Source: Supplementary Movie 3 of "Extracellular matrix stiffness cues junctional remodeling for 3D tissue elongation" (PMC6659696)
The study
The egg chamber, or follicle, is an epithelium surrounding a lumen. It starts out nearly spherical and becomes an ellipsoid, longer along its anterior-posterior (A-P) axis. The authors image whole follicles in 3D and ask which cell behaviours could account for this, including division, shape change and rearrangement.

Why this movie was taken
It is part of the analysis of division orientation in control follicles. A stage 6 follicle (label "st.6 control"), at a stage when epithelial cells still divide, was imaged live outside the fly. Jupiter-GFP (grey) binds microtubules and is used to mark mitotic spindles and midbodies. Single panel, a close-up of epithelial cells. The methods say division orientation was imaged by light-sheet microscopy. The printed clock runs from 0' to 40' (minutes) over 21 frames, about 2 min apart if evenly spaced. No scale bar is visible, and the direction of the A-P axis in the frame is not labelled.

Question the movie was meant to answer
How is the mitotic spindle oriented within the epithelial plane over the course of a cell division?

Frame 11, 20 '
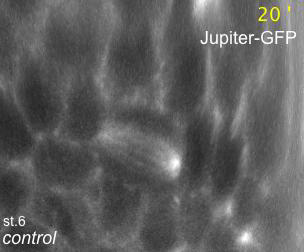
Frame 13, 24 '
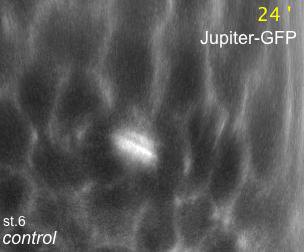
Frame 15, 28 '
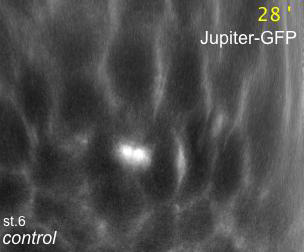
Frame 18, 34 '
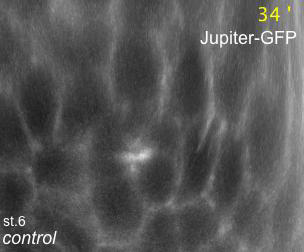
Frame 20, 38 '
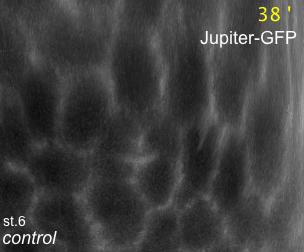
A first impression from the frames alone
The same side stays dim from anaphase to interphase, suggesting division out of the epithelial plane and a displaced daughter. Seen: at 18' the half-spindles are nearly equal, but at 20' the pole toward the elongated neighbours is much brighter. At 30-32' the midbody lobe on that side is brighter, and from about 34' the daughter on that side is the one with a clear interphase-like interior, while its sister stays pale with no nuclear outline. The notes explain each asymmetry separately by focus. Their agreement on one side suggests a single cause: a tilt in depth arising around anaphase that leaves one daughter at another apical-basal level. Follicle cell daughters can be born displaced and then reintegrate, so this could be such an event. A real difference between the two poles or daughters is the alternative.

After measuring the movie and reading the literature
Dim pole and pale daughter: no sustained link
In one dividing fly egg-chamber cell a spindle pole looks dim for a single frame and the daughter on that side is later slightly paler than its sister, but the same side is not paler in between and the movie contains no depth information, so birth of a daughter outside the sheet is neither shown nor excluded.

The test this idea needs, the depth of the two poles and daughters, cannot be made: the movie is one projected layer. The test that can be made, whether the same side stays dim, came out against it. All statements concern one division.

Two parts of the observation hold. At 20 minutes the pole facing the elongated neighbours is 2.2 times brighter above background than its partner, more than any of 10 pole measurements from two spindles in the authors' other Jupiter-GFP movie. From 30 to 40 minutes the far-side daughter is paler than its sister in 5 of 6 frames, by 0.05-0.13 of the contrast range.

They are not continuous. The pole difference occupies one of ten frames and is absent two minutes before and after; at 4-8 minutes the asymmetry runs the other way, if poles are followed by the shortest rotation. Across 20-40 minutes the far side is paler in 5 of 11 frames, tied in 2 and darker in 4. The midbody lobes are near saturation and differ by at most 6%.

One measurement went against my first reading. At 34-40 minutes the far-side daughter is paler than every non-daughter cell measured, 8 or 9 per frame, so it is not ordinary neighbour variation. However, its sister is also paler than all of them by 36-40 minutes. The late paleness is mainly a feature of both new cells. Whether that reflects depth, small re-forming nuclei or cytoplasmic microtubules is untested.

In the other movie, the paler flank changed side in all three usable midbodies, although two kept one side for five frames. A short one-sided run is therefore weak evidence.

My best account is two separate ordinary effects: layer sampling at 20 minutes, and a state shared by both daughters later (about 60%). The layer-sampling part is inferred; the paper gives thin-layer settings for its fused 3D maps, not for this movie. A tilt that displaces one daughter remains at about 25%. It would be ordinary: roughly half of follicle cells are reported born without basement-membrane attachment and then reintegrate. Only a link between rotation and tilt would be new, and nothing here tests it.

The source paper shows this division in Supplementary Fig. 2b, including the unequal poles, but analyses in-plane angles only. The original stack, with pole depth measured from 18 to 40 minutes, would settle the question.

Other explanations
1. Tilt in depth leaving one daughter displaced (about 25%). For: left pole dim at 20', left sister palest of all measured cells at 34-40', and about half of follicle cells are reported born lacking basement-membrane attachment. Against: no continuity at 22-28'; the sister is nearly as pale by 36-40'; no z data; no reintegration seen by 40'. Both sisters lying off the sampled layer fits the late frames equally well and would not require a one-sided tilt.

2. Wrong cell or only part of a cell compared (about 8%). For: the right side also contains a pale area (0.26-0.35) above the dark patch used. Against: the patch lies inside the right border of the dividing cell.

3. Real pole or daughter difference, such as microtubule density or cycle timing (about 7%). For: left goes pale first. Against: poles are equal at 16-18' and 22'.

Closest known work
PMC11075550 (opened at passages): nearest. States, citing Bergstralh 2015 and Cammarota 2020, that roughly half of follicle cells are born lacking basement-membrane attachment and then reintegrate, mediated by Fas2, Nrg and to a lesser extent Fas3. Same tissue and same proposed event; this movie adds no depth evidence. All that would be left as new is a link between A-P rotation and tilt, which is untested. The two primary papers were not found by my searches and not opened.

PMC4958339 (opened at passages): wing-disc spindle angles; notes that in other epithelia misplaced daughters reintegrate. Different tissue.

PMC11772804 (opened at passages): follicle-cell ring constricts towards the apical side and the midbody is apical; not about unequal daughters in what I read.

PMC6659696 (source, opened): this movie, in-plane orientation only.

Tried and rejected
My first draft said non-dividing cells vary as much as the late daughters; ranking the daughters against non-daughter cells refuted this for 34-40', so it is withdrawn. My first draft also miscounted Movie 2 sign reversals; two tracks have jumping axes and are now left out. Fixed-disc interior means and hand-axis half-spindle ratios were rejected as contaminated or off-centre. Automatic pole peaks missed the right pole near the box edge; fixed positions were used. Global defocus at 20': sharpness 0.0047 within 0.0043-0.0058 across frames, so not supported. Frame brightness varies (median 46-97), so only within-frame measures are used. Darkness at 22-28' may be microtubule-poor cytoplasm rather than nucleus, so it does not prove equal depth.

